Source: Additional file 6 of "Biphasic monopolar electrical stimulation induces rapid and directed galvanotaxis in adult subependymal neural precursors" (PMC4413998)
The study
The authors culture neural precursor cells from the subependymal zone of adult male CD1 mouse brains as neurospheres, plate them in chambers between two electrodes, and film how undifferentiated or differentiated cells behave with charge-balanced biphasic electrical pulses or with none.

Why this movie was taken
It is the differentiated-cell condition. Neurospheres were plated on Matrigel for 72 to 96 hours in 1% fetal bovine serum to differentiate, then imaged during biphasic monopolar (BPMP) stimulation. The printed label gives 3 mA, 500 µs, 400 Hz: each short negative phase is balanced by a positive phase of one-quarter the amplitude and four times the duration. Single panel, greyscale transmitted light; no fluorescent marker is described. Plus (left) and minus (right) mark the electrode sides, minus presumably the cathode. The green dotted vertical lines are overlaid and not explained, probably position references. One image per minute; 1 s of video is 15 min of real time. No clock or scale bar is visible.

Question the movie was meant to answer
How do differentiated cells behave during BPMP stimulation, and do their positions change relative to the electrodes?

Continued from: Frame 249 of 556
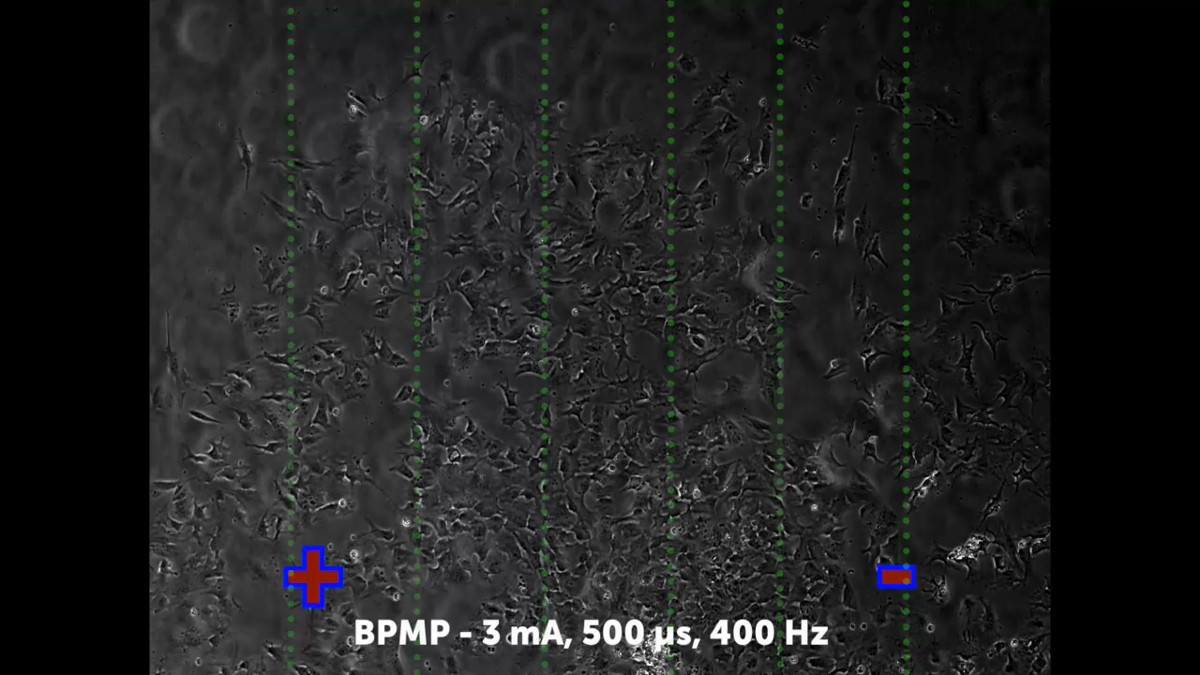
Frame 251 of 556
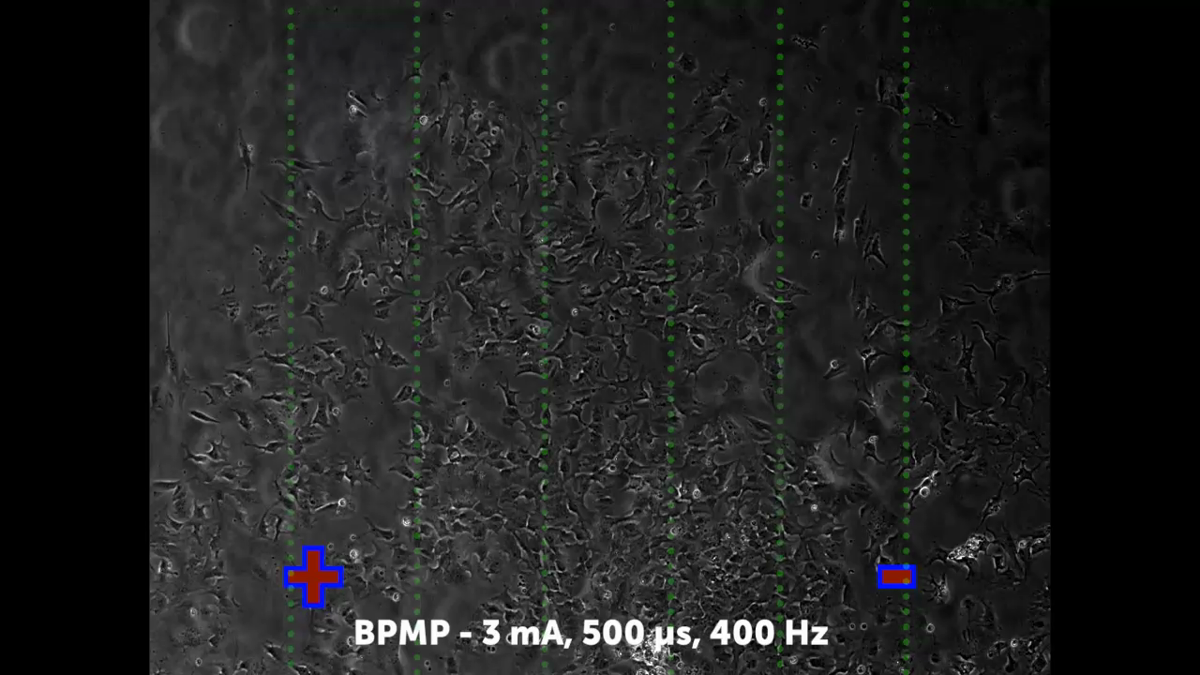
The differentiated cells show no visible movement or reshaping over these two frames, about two minutes if each frame is one image. On the plus side, the star-shaped cells around the clearings, the small rounded cells among them and the margin spindles keep their sites and outlines, and the cell in the central clearing keeps its forked ends and narrow waist. The crowded culture looks slightly darker and less hazy, but no cell edge moves with that change, so it is probably an illumination or encoding effect rather than cells thinning or detaching.

As in the earlier two-minute interval, this fits remodelling limited by slow adhesion turnover. The flat cells also show no sudden rounding or retraction just past four hours, so there is no sign here of acute contraction or widespread detachment under the labelled pulses. The interval is too short to test for slow directional drift.

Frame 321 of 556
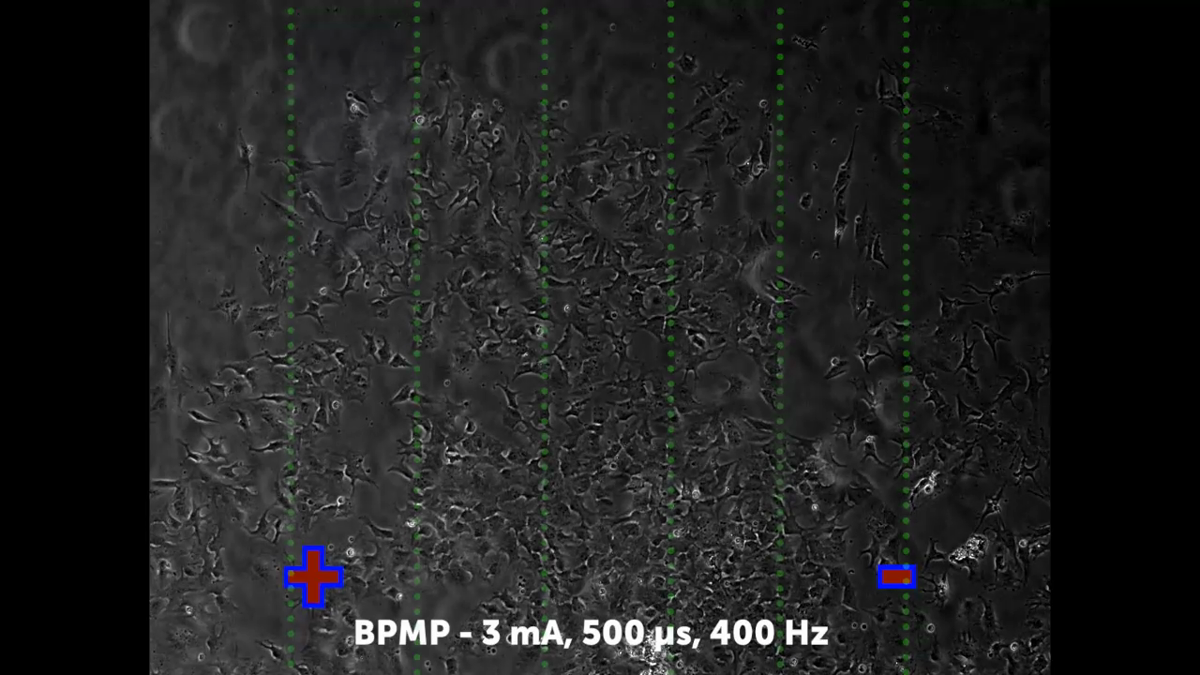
The differentiated population remains anchored at about 5 hours 20 minutes, long enough to be a real test. In the companion film of undifferentiated precursors under the same printed pulse settings, cells drift toward the minus side by roughly one cell diameter every two and a half hours; the flat cells here show no net shift beyond stage drift. The cell in the central clearing stays on its site, with only modest changes at its ends.

Shape change continues around it. At the clearing's edge, a flat cell draws in to a compact, bright-rimmed oval, probably by losing adhesion. In the upper crowded culture, another closes its lobed edge into a nearly complete disc around a dark centre, spreading with no leading side. A small, rounded, bright cell in the crowd stays compact until about five hours, then lengthens into a bar within about 15 minutes; re-spreading, division or early breakup could explain this. Near the minus side, the bright spot that one long spindle has carried at its lower end since the start brightens in the first hour, so that end has probably thickened further. Rounded cells make small shifts in both directions along the electrode axis, so no common cue from the pulses is apparent.

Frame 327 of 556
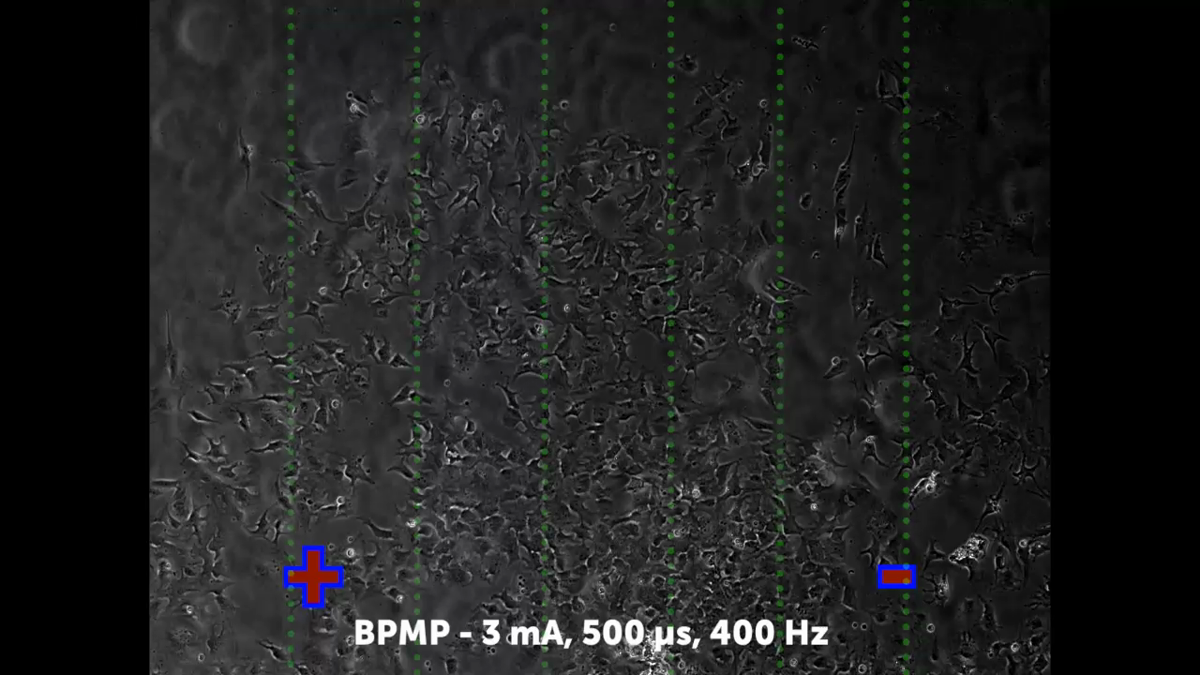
The differentiated cells stay anchored over these six frames (about six minutes if each frame is one image), but one small bright cell in the crowded culture is breaking up. The bar into which it had just lengthened turns angular and then splits into several bright lumps on the same site. Fragmentation within minutes after a long rounded phase fits apoptosis better than re-spreading or division into two daughters, though no death marker is present. Its neighbours do not round up with it, so this is a single-cell event rather than general damage from the pulses.

Elsewhere, the star-shaped cells around the clearings on the plus side, the small rounded cells among them and the margin spindles keep their sites. The cell in the central clearing holds its arms and body in place, its adhesions probably still balancing actomyosin tension. Near the minus side, the long spindle keeps the bright spot at its lower end while the rest of its body is unchanged. Six minutes is too short to add to the test for slow directional migration.

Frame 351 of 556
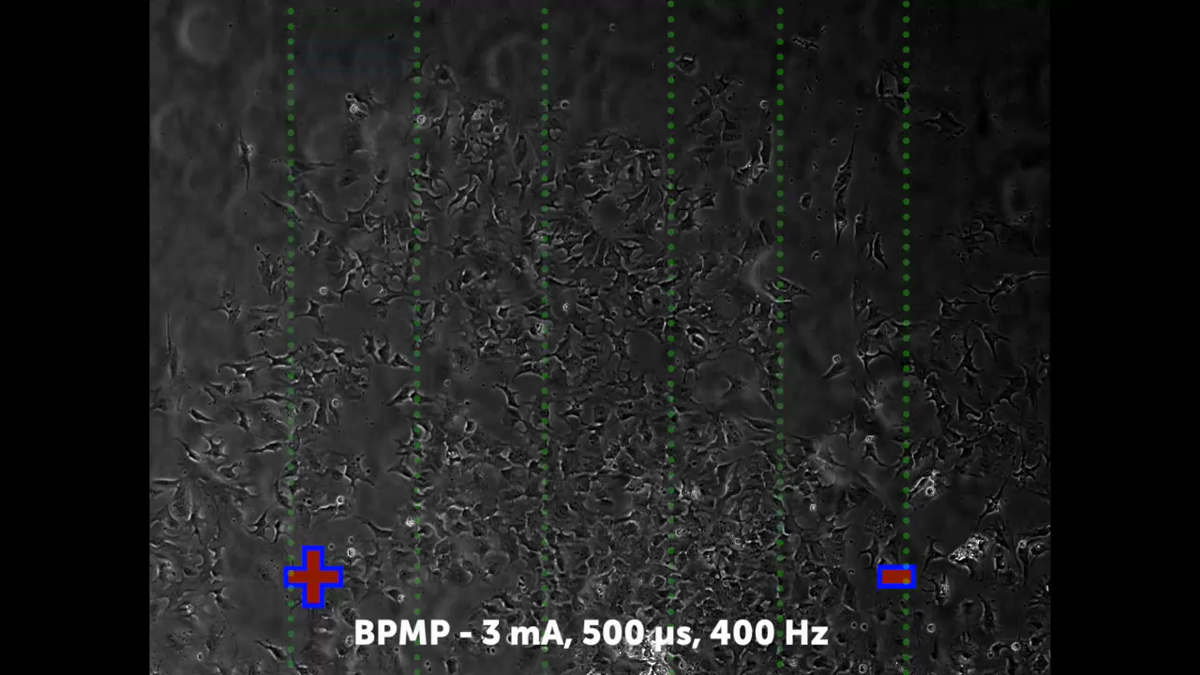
The differentiated cells are still anchored at about 5 hours 50 minutes, and reshaping continues in place without shared displacement toward either electrode. The clearest case is the long spindle near the minus side: the bright spot at its lower end dims while the broad lower body begins to draw up, leaving a thinner process behind. It has probably lost adhesion along that lower edge and contracted toward its body, which is retraction along its own axis, across the line between the electrodes, rather than a step toward either. In the crowded culture, the lumps left by the cell that broke up separate further into granules, which still fits a dying cell.

A star-shaped cell in the upper part of the culture, toward the plus side, keeps its arms splayed over the same site, and the cell in the central clearing holds its slanted body and forked ends. In such multipolar cells, opposing adhesions probably share the actomyosin tension, so no arm becomes the dominant front. In other work, directed migration in electric fields involves biasing protrusive signalling, such as PI3K activity, toward one side; no lasting one-sided protrusion is visible here. The rounded cells near the plus marker also stay put, so their wandering is intermittent.

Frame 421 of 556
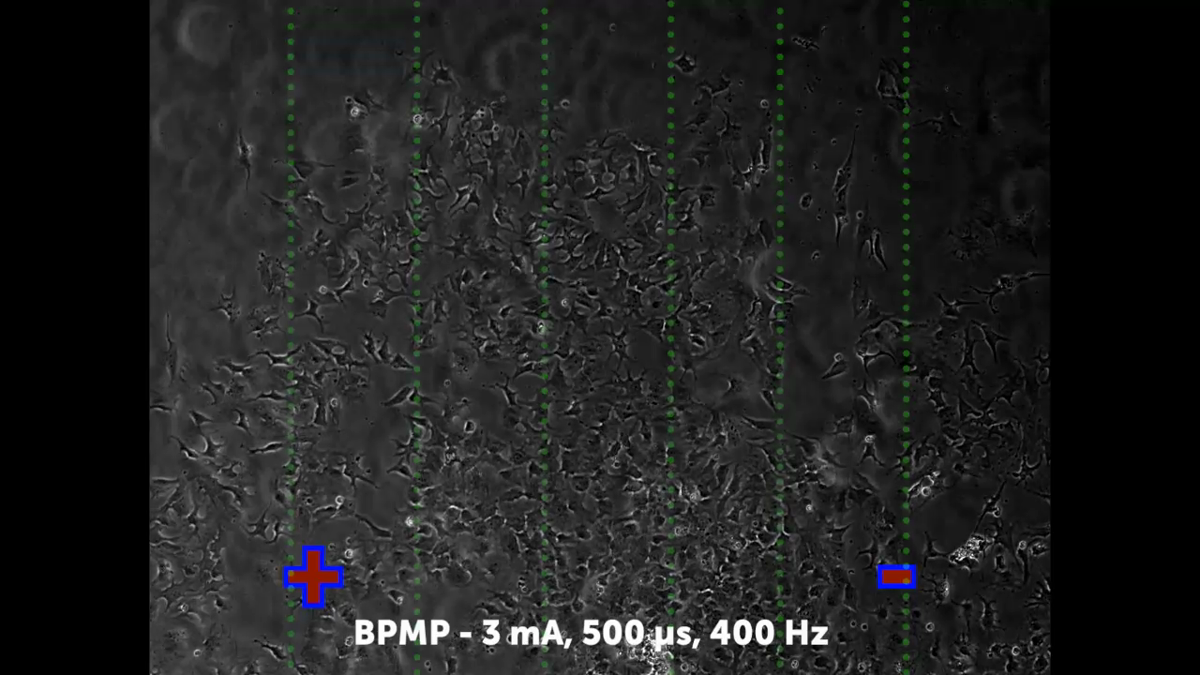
The differentiated cells remain anchored at about seven hours, and this 70-minute interval shows scattered reshaping without a shared advance toward the minus side. The long spindle near that side completes the withdrawal of its lower end within the first hour: the broad lower body narrows to a thin process while the rest of the cell holds its site. Contraction has probably outpaced adhesion at that end alone. Along the upper margin, a bright, irregular cell toward the minus side becomes slimmer, while nearby cells rearrange their outlines on almost the same sites. In the crowded culture, the fragments of the broken-up cell stay as a cluster of bright granules, neither re-spreading nor yet cleared.

The bare Matrigel remains open, and the isolated triangular cell within it keeps its site. Some rounded cells end slightly closer to the plus side, by less than a cell diameter; one beyond the plus marker accounts for most of this, while others barely move. With flat neighbours stationary, passive displacement or individual wandering is likelier than anodal migration of the population. Protrusion and contraction therefore continue, but still produce turnover of shape rather than travel.

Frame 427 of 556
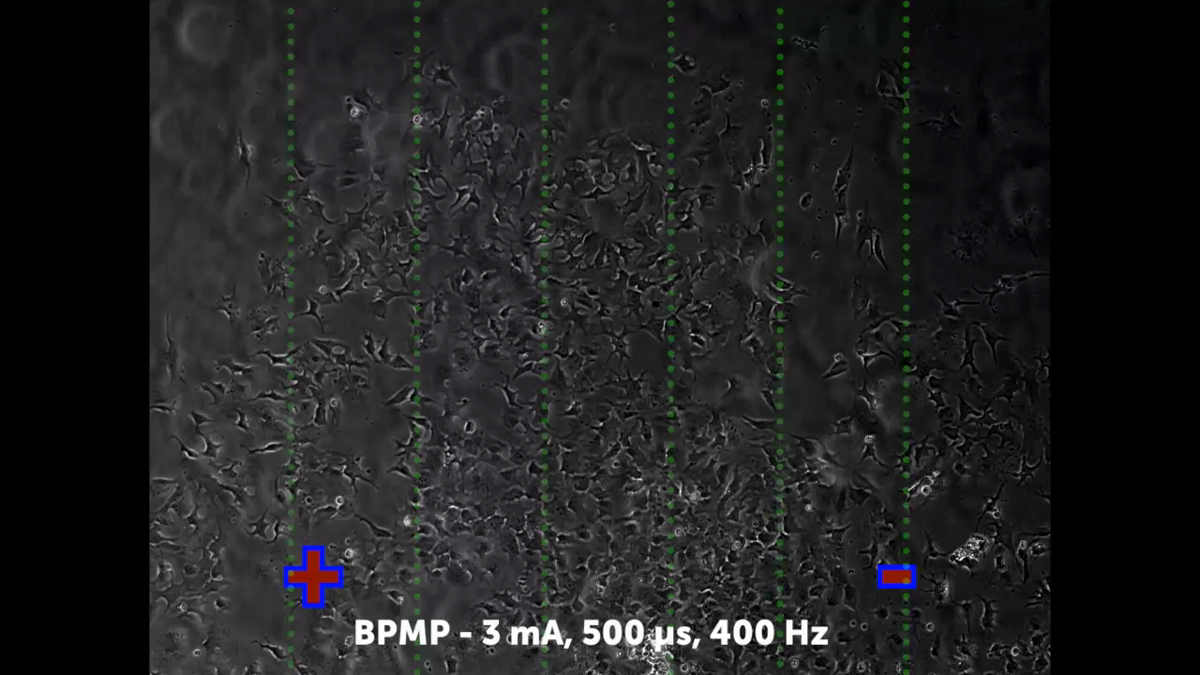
The differentiated cells hold their sites and outlines over these six frames (about six minutes if each frame is one image), just past seven hours, with no shared shift toward either electrode. In the crowded culture, the many-armed star-shaped cells keep their processes splayed over the same spots, and the rounded bright cell at the edge of a clearing on the plus side neither spreads nor detaches. Near the minus side, the long spindles and the triangular cell in the bare Matrigel are equally still.

This again fits adhesions that turn over too slowly for arms to be drawn in or extended visibly within minutes. The crowded culture looks slightly hazier and softer toward the end, but cell edges do not move with that change, so it is probably encoding rather than flattening or membrane activity. The interval is too short to add to the test for slow directional migration.

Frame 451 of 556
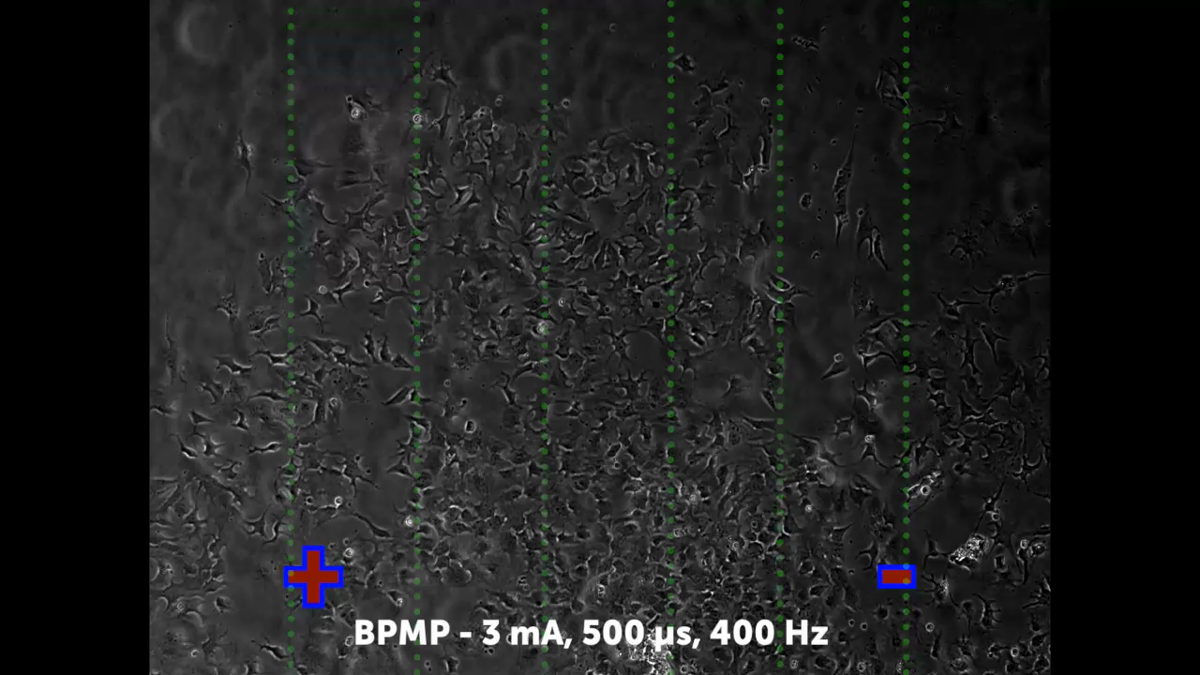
The differentiated cells remain anchored at about seven and a half hours, with no shared displacement toward either electrode. On the plus side, the spindle and star-shaped cells bordering the clearings keep their bodies and arms on the same sites, and the rounded cells among them barely shift. Nearer the minus side, the bare Matrigel remains open and the isolated triangular cell stays in place. Established adhesions are probably still holding the cells against their own contractility, without one end becoming a lasting front.

Reshaping is slower than in the first hours but has not stopped. Beside the long spindle near the minus side, a faint, granular flat cell begins to sharpen along its edges next to a slimmer neighbour, a curved margin now spanning the gap between them. It has probably started to contract and thicken against a shared contact. Outlines in the crowded culture and along the upper margin also change little by little through the interval, as expected if adhesions turn over over tens of minutes.

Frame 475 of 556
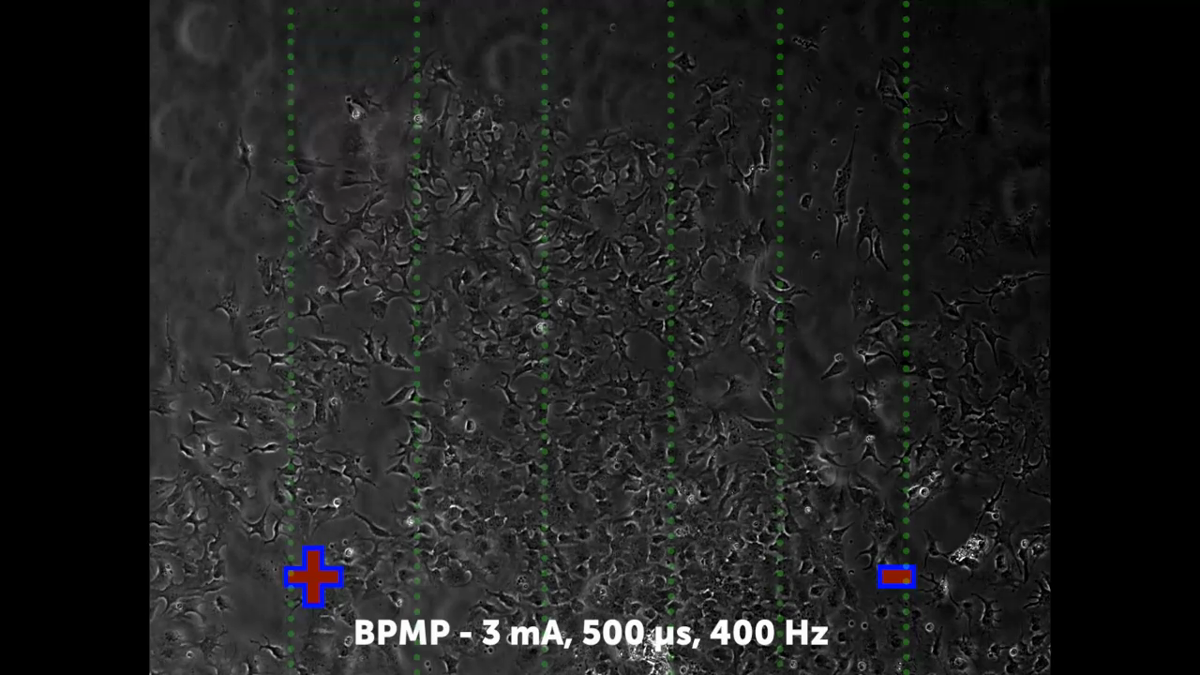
The differentiated cells stay anchored through this interval, just under eight hours in, with slow reshaping and no shared shift toward either electrode. Near the minus side, the granular flat cell beside the long spindle darkens and gains crisp, concave edges, and its arched margin now runs into its slim neighbour. It has probably drawn in its lamella while keeping the contact, which makes the pair branched without moving either cell. In the crowded culture, the star-shaped cells keep their arms around the same small clearings, and the cell in the central clearing holds its site.

The clearings stay open although cells with free edges border them. In many other cell types, free space is itself enough to draw cells outward, so these cells probably lack sustained front-rear polarity in general, rather than only failing to read the electrical cue. Strong adhesion to the Matrigel could have the same effect. There is also no widespread rounding or peeling, so immobility is unlikely to reflect gross injury from the pulses, although cell shape alone cannot establish viability.

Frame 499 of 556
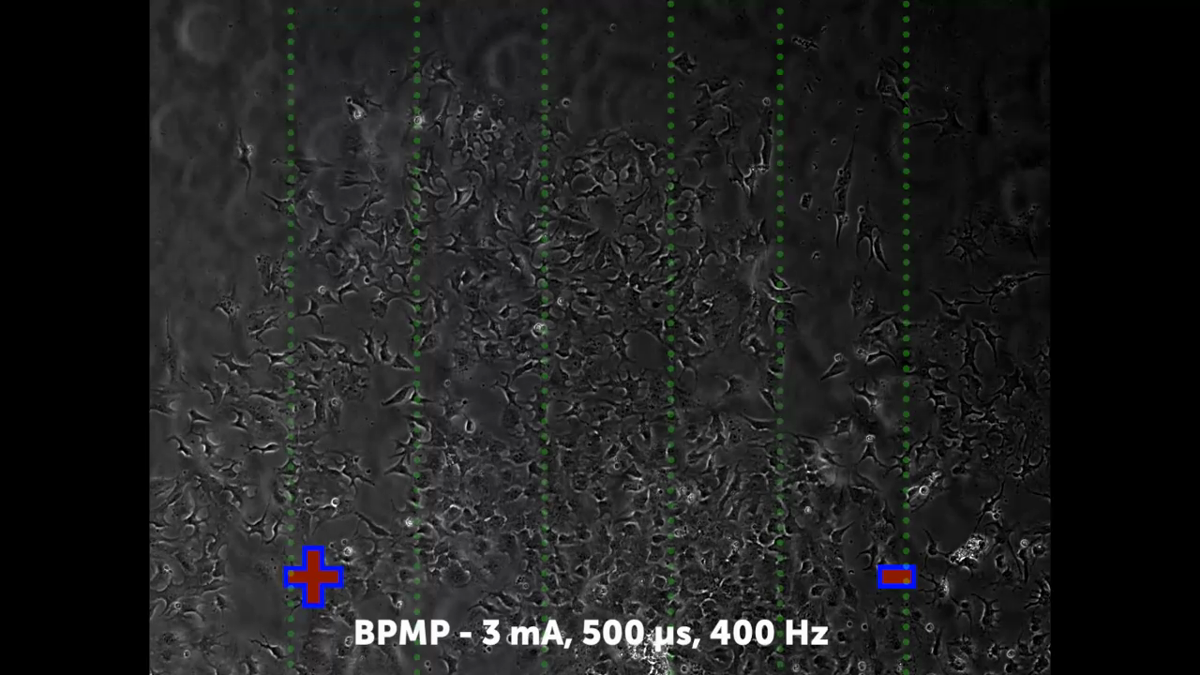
The differentiated cells remain anchored at about 8 hours 20 minutes, with only slow reshaping and no shared shift toward either electrode. In the crowded culture, the star-shaped cells keep their arms around the same clearings, and the cell in the central clearing stays on its site with its ends still splayed, probably in another pause between spreading and retracting. The long spindle near the minus side has not advanced either. At the edge of the bare Matrigel below it, a small rounded body moves slightly away from a star-shaped cell and gains a brighter rim; it may be a bleb, debris or part of a neighbouring cell, and nothing shows which.

The compact bright cell in the clearing toward the plus side keeps its oval outline, neither spreading nor splitting into a pair, as it has for more than three hours. Mitotic rounding in many cultured mammalian cells lasts about an hour or less, so persistent rounding is more likely weak attachment or a dying cell, though its identity remains unknown. No clear division is visible among the flat cells, but crowding could hide one.

